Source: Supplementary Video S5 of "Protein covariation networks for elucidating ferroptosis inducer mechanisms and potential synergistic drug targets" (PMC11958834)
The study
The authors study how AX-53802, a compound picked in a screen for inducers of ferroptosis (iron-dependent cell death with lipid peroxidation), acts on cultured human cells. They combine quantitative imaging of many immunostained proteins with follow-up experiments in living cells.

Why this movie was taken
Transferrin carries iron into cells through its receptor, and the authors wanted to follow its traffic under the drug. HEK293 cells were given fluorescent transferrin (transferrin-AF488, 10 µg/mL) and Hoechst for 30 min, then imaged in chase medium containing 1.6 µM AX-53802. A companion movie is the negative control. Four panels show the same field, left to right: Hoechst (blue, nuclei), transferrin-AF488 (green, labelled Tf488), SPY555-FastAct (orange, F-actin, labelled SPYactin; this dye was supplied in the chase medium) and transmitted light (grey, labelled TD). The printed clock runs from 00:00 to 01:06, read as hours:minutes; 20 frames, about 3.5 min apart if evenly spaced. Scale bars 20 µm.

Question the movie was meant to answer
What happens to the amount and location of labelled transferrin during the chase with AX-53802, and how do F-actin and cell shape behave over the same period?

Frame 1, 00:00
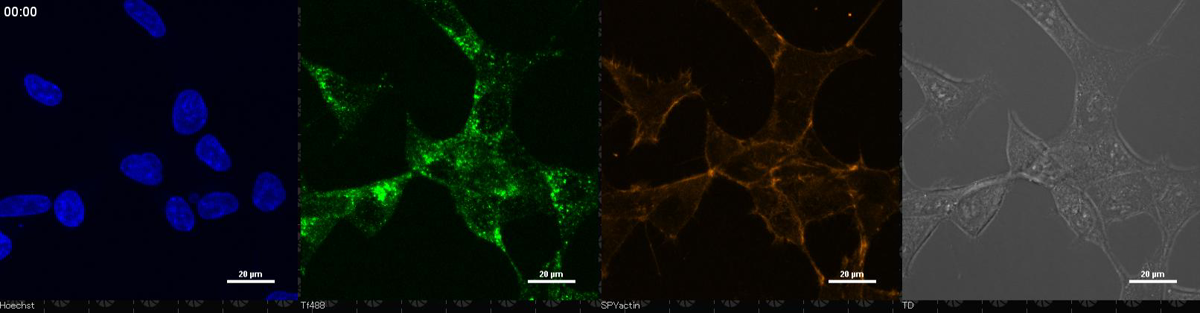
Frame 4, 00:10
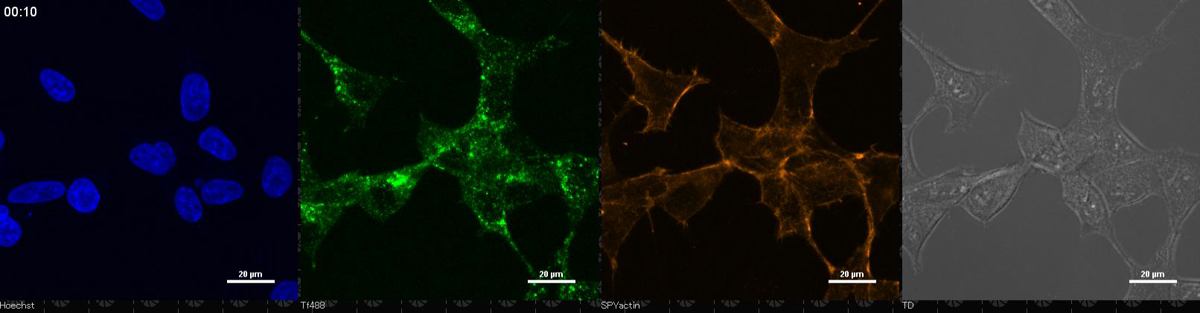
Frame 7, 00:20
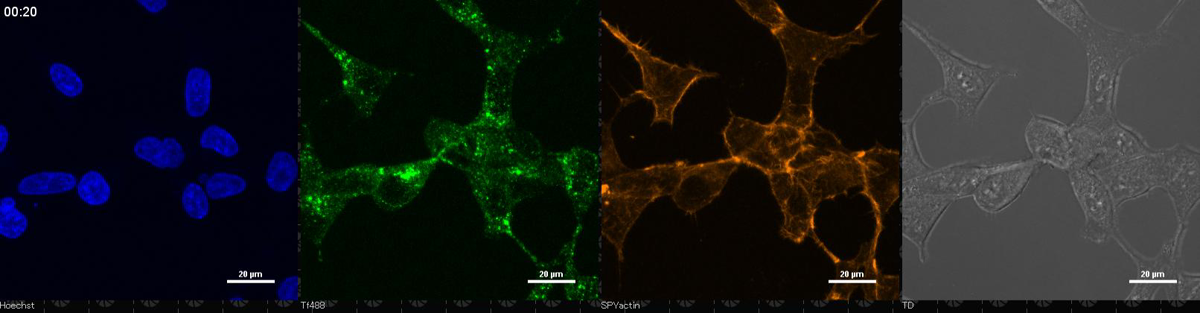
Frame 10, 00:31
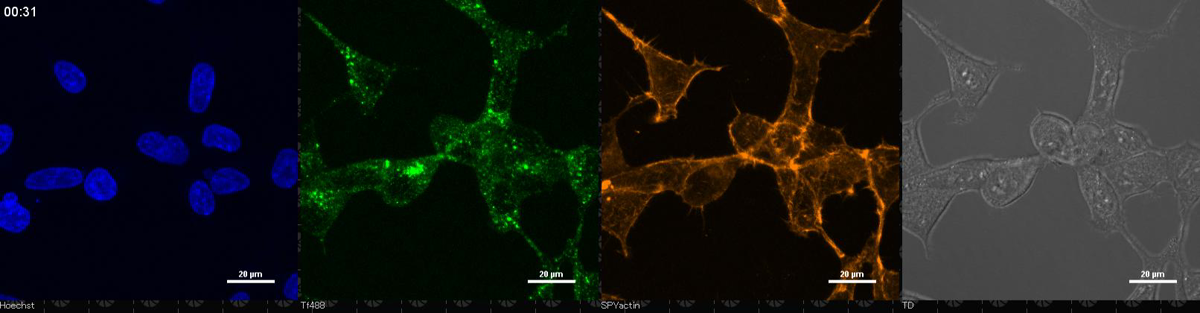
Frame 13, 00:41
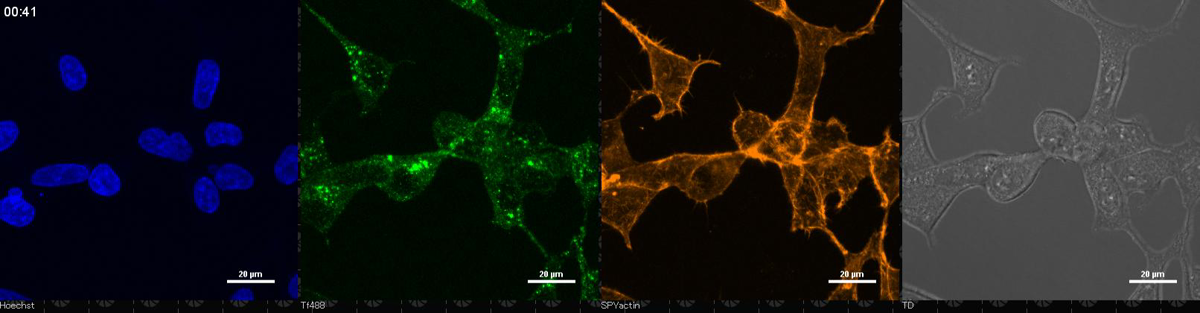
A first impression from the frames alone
Contraction and rounding begin within 10–20 minutes, together with the transferrin delay. Seen: the isolated and column-like cells narrow by 00:10. The junction cell withdraws its pointed corner by 00:17–00:20 and stays rounded, with an uncondensed nucleus. Control cells stay flat. This is earlier than the 1 h rounding described for the longer movie, and long before death. Inference: an early tension or adhesion change may share a cause with slowed recycling, or slow the return of integrins and membrane. It may be upstream of lipid peroxidation rather than a result of it.

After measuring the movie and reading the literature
Drug-treated cells start pulling in early
In one movie, cells given a ferroptosis-inducing drug slowly lose spread area and one rounds up over the first 10–30 minutes, before the one hour the authors state, but whether the drug causes it, and whether it comes before lipid damage, is untested here.

Several needed tests are missing: no pre-drug baseline, density-matched vehicle field, Fer1, contractility inhibitor, or peroxidation readout in these cells. Cause and mechanism are therefore untested.

What is seen is a gradual loss of spreading in the one AX-53802 transferrin field. Of the four cells named, the column-like one narrows clearly by 10 min (20.4 to 17.4 um), and the junction cell loses its point by 20 min and is round by 31 min. The isolated cell depends on the threshold: 659 to 622 um2 or 636 to 634 um2 at 10 min. The fourth was judged by eye. Field coverage falls 15% by 31 min, or 7% with a stricter mask; the control is flat.

The control is much denser, so I also measured nuclei. By 31 min six of seven treated nuclei are 5-18% smaller and one is larger; five of five control nuclei are 0.98-1.06. At 10 min the groups are not cleanly separated, and one control nucleus dipped to 0.88 before recovering. Focus is steady.

Other movies limit the claim. S1 treated cells contract, but only from about 45 min, while S2 controls spread. Dense treated cells in S3 do not contract, and untreated S4 cells open gaps. The 10-20 min onset is thus seen in one of three drug movies, and S1's 15 min sampling and S3's density make them imperfect tests. Density and handling remain a serious rival.

The transferrin link is coincidence in time. Shrinkage does affect the readout: at 31 min treated mean label is 0.99 of its start but total is 0.89; at 66 min 0.87 and 0.73, against 0.47 and 0.48 in control. The delay survives, but a mean-intensity measure of the kind in Fig. 4E can overstate it where cells shrink; whether it does there is unknown.

The authors report rounding from 1 h and treat 5-60 min as before significant shape change, while tying falling pFAK aggregates in that window to rounding, with Fer1 rescue. An earlier onset would refine their timetable, not add a new process. Nothing here places contraction upstream of lipid peroxidation, measured in the paper at 1 h. With RSL3 in NIH-3T3, peroxidation came before rounding and Fer-1 blocked rounding; actin-labelled shrinkage is also published. The most likely reading is the early part of known ferroptotic rounding, about 60% for the drug as cause.

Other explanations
1. Lower density plus medium exchange: about 28%. For: decline begins at frame 1, S5 covers 0.51 against 0.78 in S6, so more free edges can retract; untreated S4 opens gaps; dense treated S3 does not contract. Against: S6 had the same handling and its free-edge cells stay spread; nuclei narrow only in S5 by 31 min; S2, also sparse, spreads. 2. F-actin probe or light dose: about 8%. Both movies share it and S6 stays flat, though actin signal rises more in S5 (3.7-fold against 2-fold). 3. Focus, drift or threshold artefact: about 4%. Sharpness is steady and transmitted light shows the rounding, but the size of the fall halves with the stricter mask. 4. A shared cause with the transferrin delay: not testable beyond coincidence in time in one field. Mean label in S5 is 0.99 at 31 min while total is 0.89, and 0.87 against 0.73 at 66 min; S6 is 0.73 and 0.78 at 31 min, 0.47 and 0.48 at 66 min. Contraction inflates the mean but the delay remains in the total. Display scaling is unknown.

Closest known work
Nearest: PMC8167089 (opened). Single-cell timing in RSL3-treated NIH-3T3: rounding is a ferroptosis hallmark, comes after lipid peroxidation, and is blocked by Fer-1. Same: GPX4 inhibitor, live rounding. Differs: cell line, rounding aligned to the calcium rise, no transferrin. PMC11625328 (opened): RSL3 in HT1080 with actin chromobody, 'progressive cell shrinkage, loss of adherence, and eventual rupture'; the passages read give no onset time. PMC12727941 (opened by keyword): nuclear F-actin with RSL3; no shrinkage passage found. What is left as new: only an earlier apparent onset, in one HEK293 field with AX-53802.

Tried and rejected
Focus change, stage drift and repeated frames were checked and do not explain the change. Measurements against the reading: near-fixed threshold on the isolated cell shows no change at 10 min; log-Otsu mask halves the field effect; nuclear area at 10 min does not separate fields, with 1 of 5 control nuclei dipping to 0.88; 1 of 7 treated nuclei grew; S1 flat to 30 min; S3 gaps closed; S4 control gaps opened. Log-Otsu on S6 gave 0.520 rising to 0.627 but missed dim cell interiors, so it is not used as evidence of spreading. The loosest S1/S2 texture mask separated the two movies weakly (S1 0.703 to 0.726 and S2 0.685 to 0.742 over 0:00-1:15). Six literature searches found no 10-20 min contraction report for a GPX4 inhibitor; this is a title and abstract search only.

